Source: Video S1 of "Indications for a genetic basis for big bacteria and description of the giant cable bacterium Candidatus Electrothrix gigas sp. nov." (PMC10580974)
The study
Cable bacteria are multicellular, filamentous, sulfur-oxidizing bacteria that live in sediment, with filament diameters from about 0.4 to 8 µm. The authors compare genomes of single filaments from coastal sites, and use fluorescence in situ hybridization and microscopy, to ask whether thick filaments differ genetically from thin ones.

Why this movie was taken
It shows living material alongside the fixed-sample images. Tufts of filamentous bacteria were washed out of intertidal sediment from Hou, Denmark, and mounted live. The authors identify the thick filaments as the cable bacterium Candidatus Electrothrix gigas; the preparation also held Beggiatoaceae and thinner cable bacteria, but no labels say which filament is which. Single panel, phase contrast, 40× objective, no stain or fluorescent marker; colours report nothing specific. Filmed with an iPhone 11 through the microscope eyepiece, in real time, stated 29.97 frames per second; about half of the file's 501 frames are repeats, so the exact duration is unsure. No clock or scale bar. The paper gives 6.1 ± 0.3 µm as the diameter of thick filaments in this preparation.

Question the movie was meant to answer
What do the living thick filaments look like, and do they change position or shape over time?

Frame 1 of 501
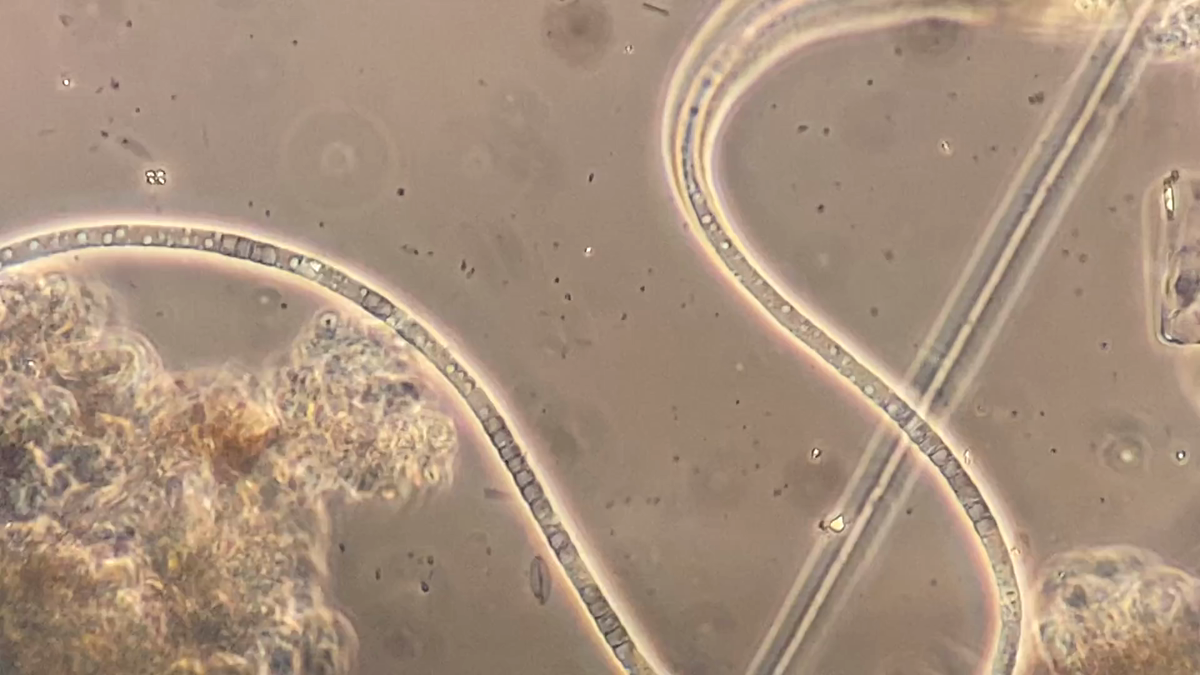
Cable bacteria are chains of cells joined end to end within a shared outer envelope. In other work, conductive fibres in that envelope carry electrons from cells oxidizing sulfide in deeper sediment to cells reducing oxygen near the surface, so the chain works as one organism. Cable bacteria also glide, which probably helps them span that gradient. Here they have been washed out of the mud, so the normal separation of sulfide and oxygen is probably disrupted. The movie asks whether thick living filaments move or change shape.

Two long filaments bend smoothly without visible breaks, showing that the chains are flexible. Cross-walls divide them into short cells of nearly constant width, while cell contents vary along each chain: some stretches hold dark, block-like cells, and others hold pale cells with round, bright bodies. These may be vacuoles or storage inclusions; phase contrast cannot identify them. The filaments fit thick *Ca.* Electrothrix gigas, but Beggiatoaceae, which often store sulfur globules, remain possible without labels. A straighter filament-like structure crosses one of them out of focus, so its cells cannot be judged. Sediment aggregates lie alongside and could anchor or obstruct the filaments. One frame cannot reveal whether the bends are held passively or produced by gliding.

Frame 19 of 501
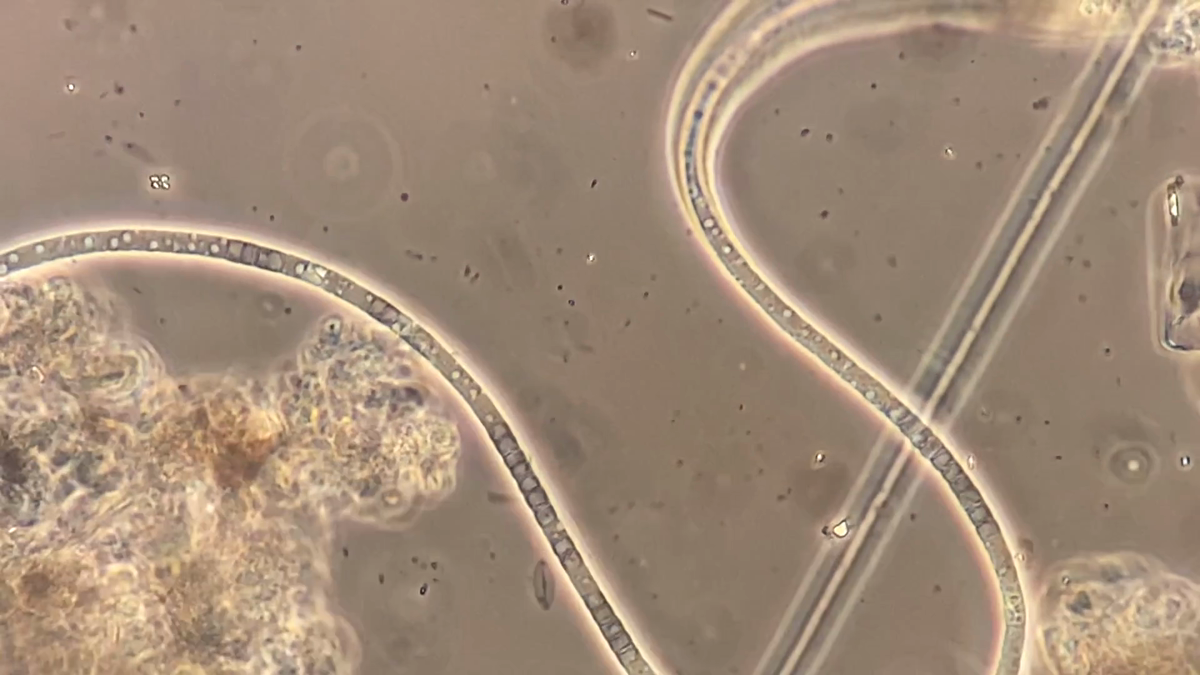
Both filaments are already gliding along their own length, although the movement is easily hidden by the drift of the whole view. With that drift removed using free particles and the aggregate, the cells of the chain over the large aggregate advance by about a tenth of the filament's width toward its dark stretch, roughly 0.6 µm if the filament is 6 µm thick. The second chain's cells move a similar distance the other way, up toward its out-of-focus loop. Fixed particles and the aggregate agree with one another to within a fraction of that, so the slip is small but probably real.

Over about 0.6 s or less this is close to 1 µm/s, faster than the roughly 0.5 µm/s usually quoted for cable bacteria but a normal speed for gliding filaments: gliding cyanobacteria average about 1 µm/s (PMC12286601). The dark cells and those with bright bodies keep their order, and the curves barely change, so each chain slides along its own bent path. Slight refocusing probably explains the changed texture of the aggregate and the crisper inclusions.

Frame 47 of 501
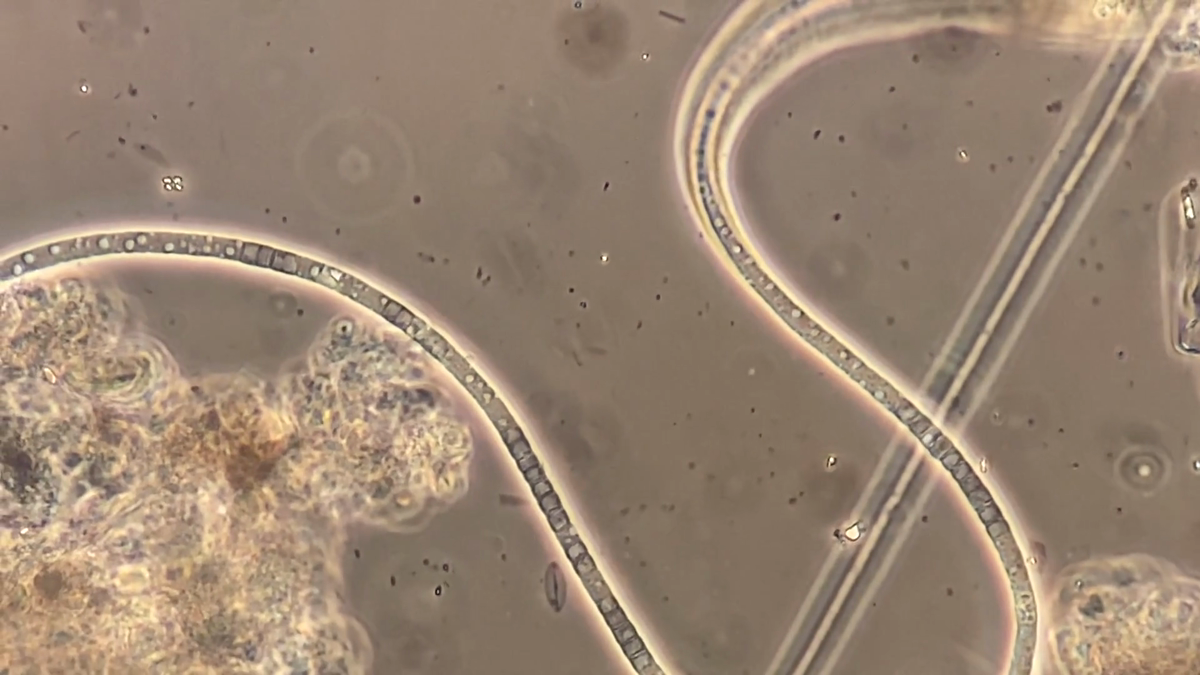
Both filaments glide along their own length. The whole view drifts again, carrying aggregates and loose particles together, but the cells of the chain beside the large aggregate go further: an angular bright body inside one cell closes on a small knob at the aggregate's edge by about an eighth of the filament's width, or 0.8 µm. The second chain's bright bodies move about a fifth of a width, roughly 1.3 µm, up toward its out-of-focus loop. The curves barely change, so each chain seems to slide along its own bent path rather than swing sideways.

Nearby particles do not share this extra motion, and the two chains move in roughly opposite directions across the view, which argues against simple flow, although a pull from outside the view remains possible. Over about 0.9 s or less, both advance at about 1 µm/s. *Beggiatoaceae* also glide, so speed cannot identify them. Secreted polymer probably helps drive or guide such movement, since gliding cable bacteria leave a trail of it (PMC12449579), but none is visible here.

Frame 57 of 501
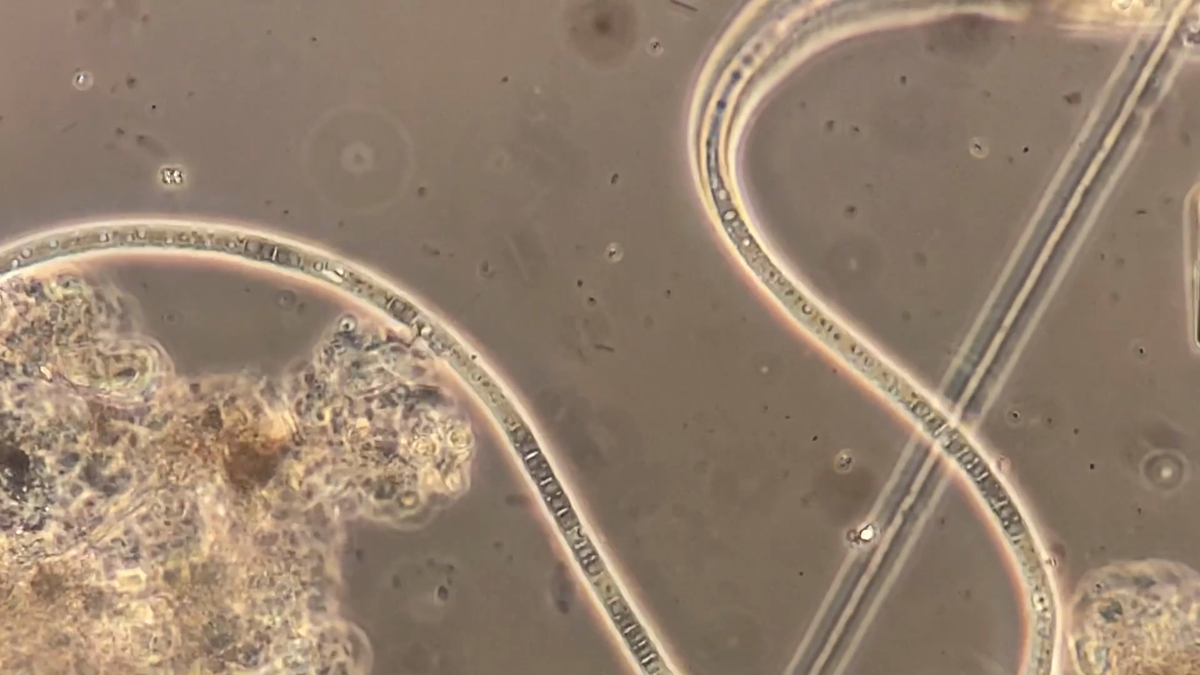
Both chains keep their curves and contacts, and a change of focus and magnification hides most of what they do in this third of a second. The particles spread apart across the view, as in a roughly 2% enlargement, and each filament spreads with them. Cells are hard to match across this jump, but their positions are consistent with both chains continuing to slide by a few tenths of a micrometre, the amount expected from their earlier pace.

The cell contents look different, but the cells have probably not remodelled. Bright round bodies become dark-edged rings and the dark blocks break into bright bars, while free particles blur into rings at the same time, pointing to focus rather than emptying or division. This fits compact bodies that differ in refractive index from the surrounding cytoplasm, such as storage inclusions or vacuoles, though it cannot identify them. The darker stretches of cells remain distinguishable in both chains, so their contents probably do vary along the filament.

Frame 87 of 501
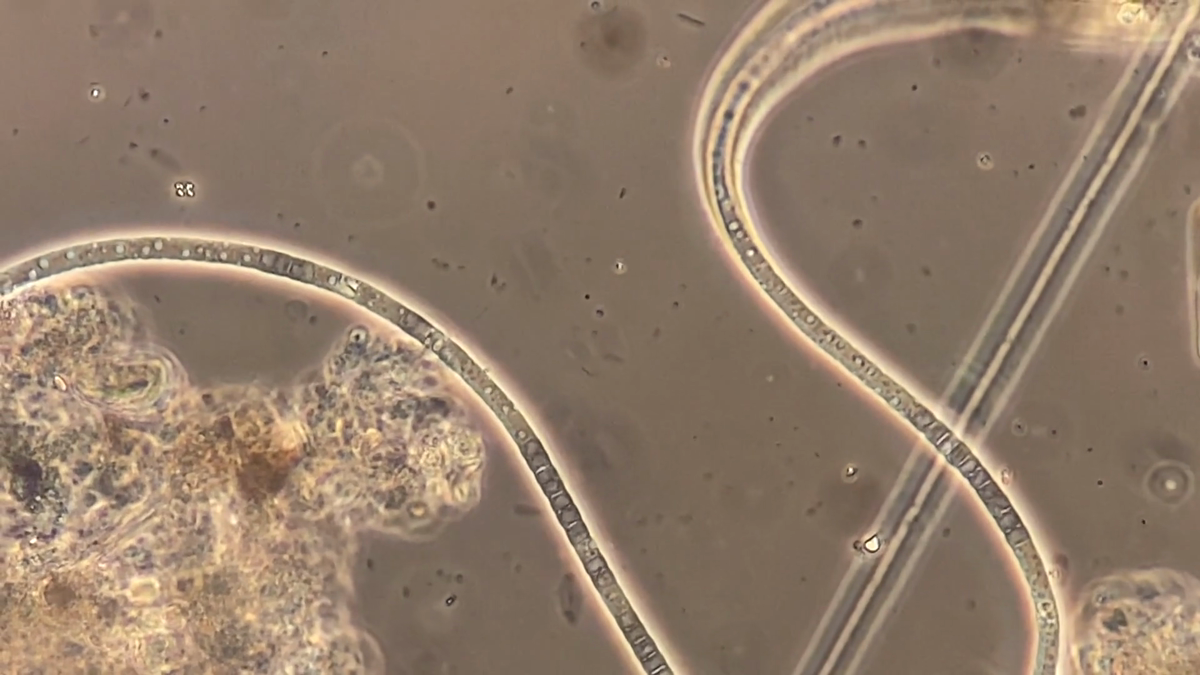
Both filaments keep gliding steadily as focus recovers. In the chain beside the large aggregate, the angular bright body is traceable again and has drawn nearer to the knob, with its cells moving about a sixth of the filament's width, or 1 µm, toward the dark stretch. The second chain's cells advance about a fifth of a width, roughly 1.3 µm, up toward the out-of-focus loop. Both chains also drift and shrink slightly with the loose particles, which comes from refocusing. Over 1 s or less this is again about 1 µm/s, so the movement is continuous rather than a single slip.

The return of bright round bodies and solid dark blocks as focus recovers supports the earlier view that the cells had not remodelled. Along the arch, the bodies keep the same order, giving way to a dark, cross-walled stretch. Cells of one chain therefore appear to keep separate cytoplasmic contents, perhaps reflecting different amounts of stored material, although phase contrast cannot say what is stored or why.

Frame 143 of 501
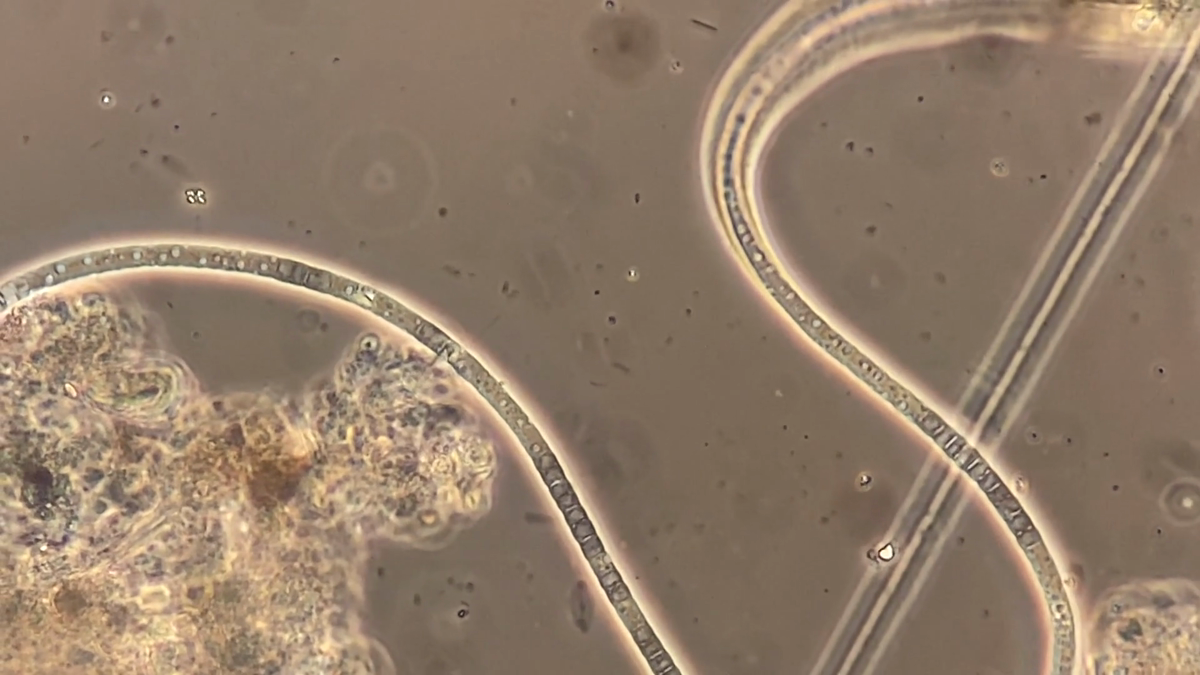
The filament draped over the large aggregate keeps gliding, its cells travelling in file along the arch toward the dark stretch. The angular bright body and the round bodies upstream of it advance relative to the aggregate's knob by about a third of the filament's width, roughly 1.8 µm if the filament is 6 µm thick, at an even pace of about 1 µm/s. Nearby loose particles move only with the view, and the arch keeps its shape, so the chain follows its own curved path.

The second chain glides too, sliding about a third of its width, or 2 µm, up into the out-of-focus loop. Its loop does not stay fixed: the bend bows outward by slightly under 1 µm while free particles inside it stay put. The far arm of the loop carries its cells along more slowly than the near one, so chain is probably being fed into the bend faster than it leaves. In other work, gliding cable bacteria bend their ends into half loops that the rest of the filament pushes forward (PMC12449579). Propulsion by secreted slime is a possible mechanism, but a pull from outside the view is not excluded for either chain.

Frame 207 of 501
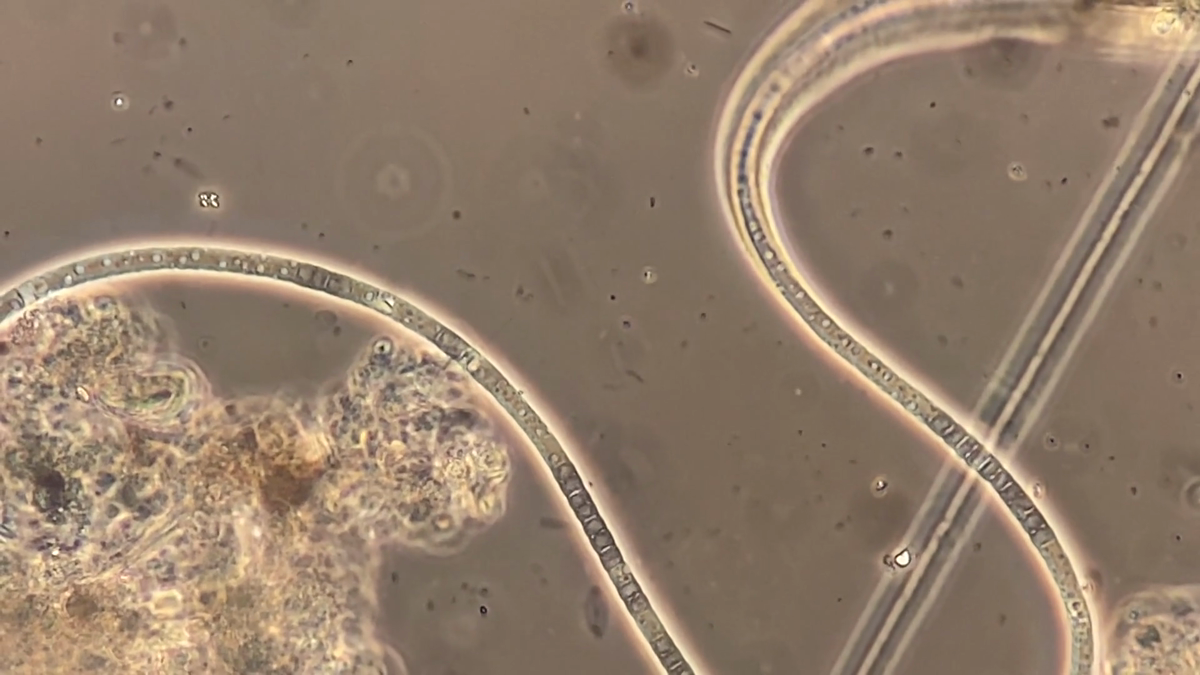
The chain draped over the aggregate is still gliding the same way, cells in file toward its dark stretch. Its angular bright body has now moved beyond the aggregate's knob, gaining roughly another third of the filament's width, about 1.9 µm if the filament is 6 µm thick. Over 2 s or less, that is about 0.9 µm/s, with no pause or reversal.

The round bodies and the dark stretch keep their order and spacing while the arch holds its form, so the chain slides as a unit rather than stretching or contracting. The aggregate moves only with the loose particles, so the chain slips past without visibly dragging it. Propulsive forces are probably spread along the filament, perhaps through adhesion or slime against the glass or sediment.

The second chain slides a little faster, about 2.4 µm up into its loop, and the bend bows outward by another half micrometre or so. Less chain travels on along the loop's far arm than enters it, so the growing bend takes up the difference.

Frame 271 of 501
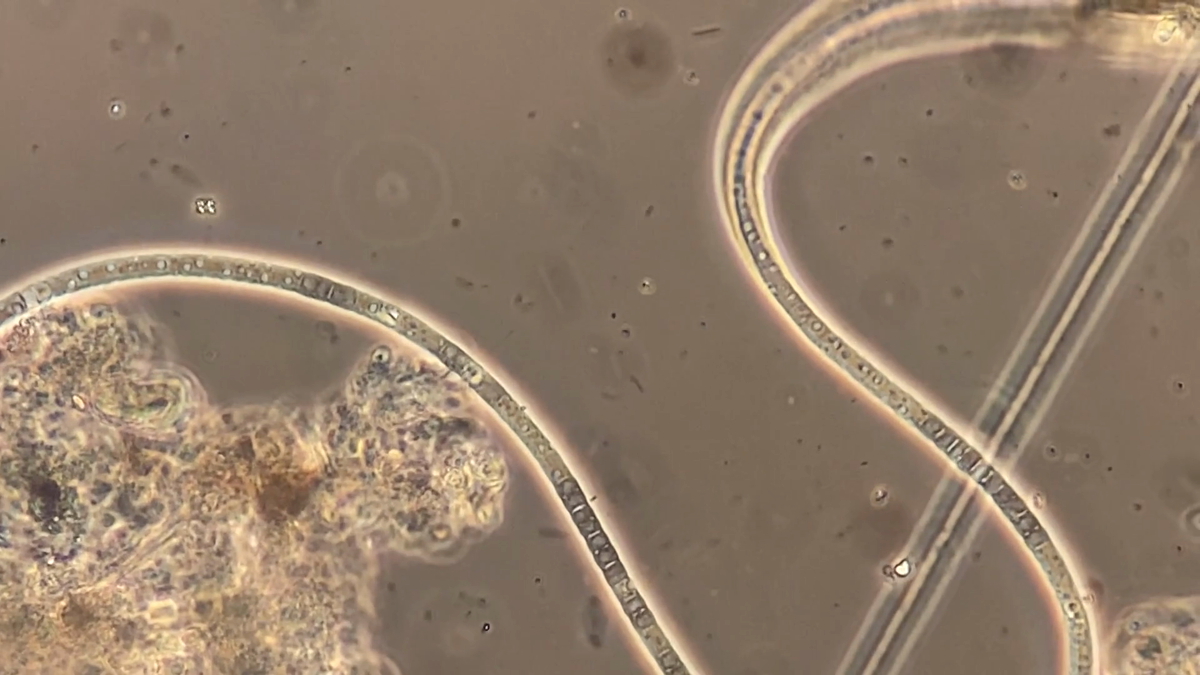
The chain draped over the aggregate keeps gliding in the same direction, carrying its cells along the arch by about another third of its width, roughly 2 µm at a 6 µm diameter. The angular bright body moves further beyond the aggregate's knob, gradually and without reversal. Since frame 87 the advance totals nearly one filament width, about 0.9 µm/s or somewhat faster, so motility is sustained.

The arch neither flattens nor tightens, and the gap beneath it stays open. A strong pull from ahead should tend to straighten the chain, and a push from behind should deepen its bend, so the constant arch modestly favours propulsion spread among many cells. A stiff chain sliding between fixed contacts could still behave this way. Only the lower, freer part of the chain has moved sideways, by about 1 µm.

The second chain behaves differently. It advances about half its width, roughly 3 µm, which is faster than the first chain, and its loop bows outward by nearly another micrometre while particles beside it stay in place. Its far arm moves only about half as far as the near one, so the bend is probably being pushed out by chain arriving from below.

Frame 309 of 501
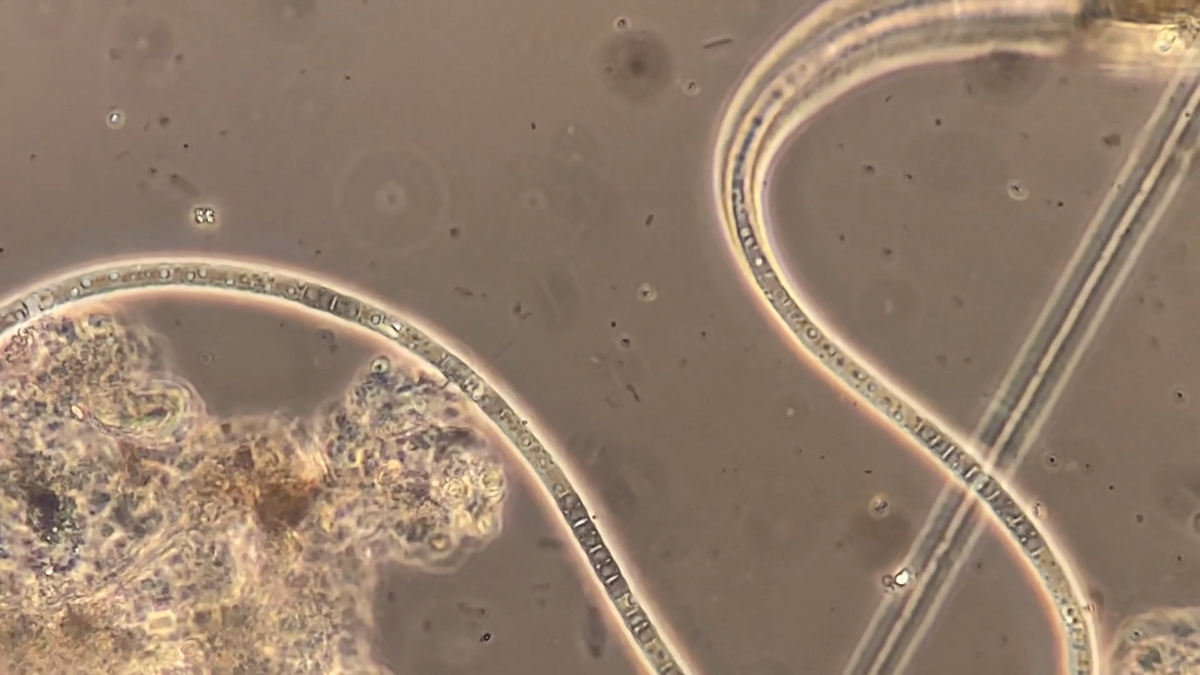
The chain draped over the aggregate glides on toward its dark stretch without slowing. Its cells advance about a fifth of the filament's width, roughly 1.2 µm at a 6 µm diameter, over 1.3 s or less. That is the same pace as before, just under 1 µm/s, and the advance is spread evenly through the interval.

The arch keeps its shape and the cells keep their order, so the cells along it move together and none visibly lags or bunches. An even speed over many seconds means that drive and drag stay balanced, even where the chain meets sediment.

The second chain also keeps moving, by about a quarter of its width or 1.4 µm, up into its loop, which bows outward slightly further. The aggregate and loose particles shift only with the view.

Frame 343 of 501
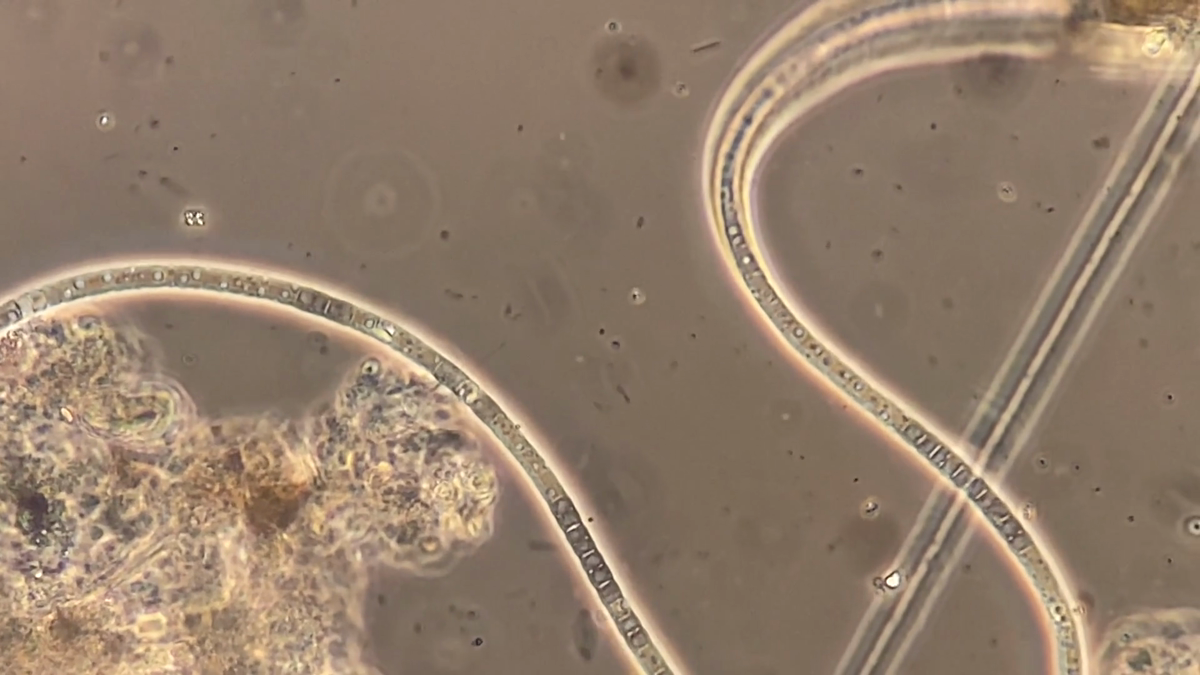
The chain draped over the aggregate is still gliding toward its dark stretch at its usual pace. Its angular bright body and the dark cells just behind it move forward by about a sixth of the filament's width relative to the aggregate's knob, roughly 1 µm at a 6 µm diameter, in 1.1 s or less. The arch keeps its shape and the gap beneath it stays open, which continues to favour a chain sliding along its own curve.

The second chain slides about a quarter of its width, or 1.4 µm, further into its loop, and the loop's bend edges outward by a few tenths of a micrometre. Both chains are therefore active, the second somewhat faster.

In the last third of a second a small oval microbe enters beside the lower end of the first chain and runs along its aggregate-facing flank, against the chain's travel. It covers about 14 µm at some 40 µm/s, far faster than the gliding, so it is probably a swimming cell.

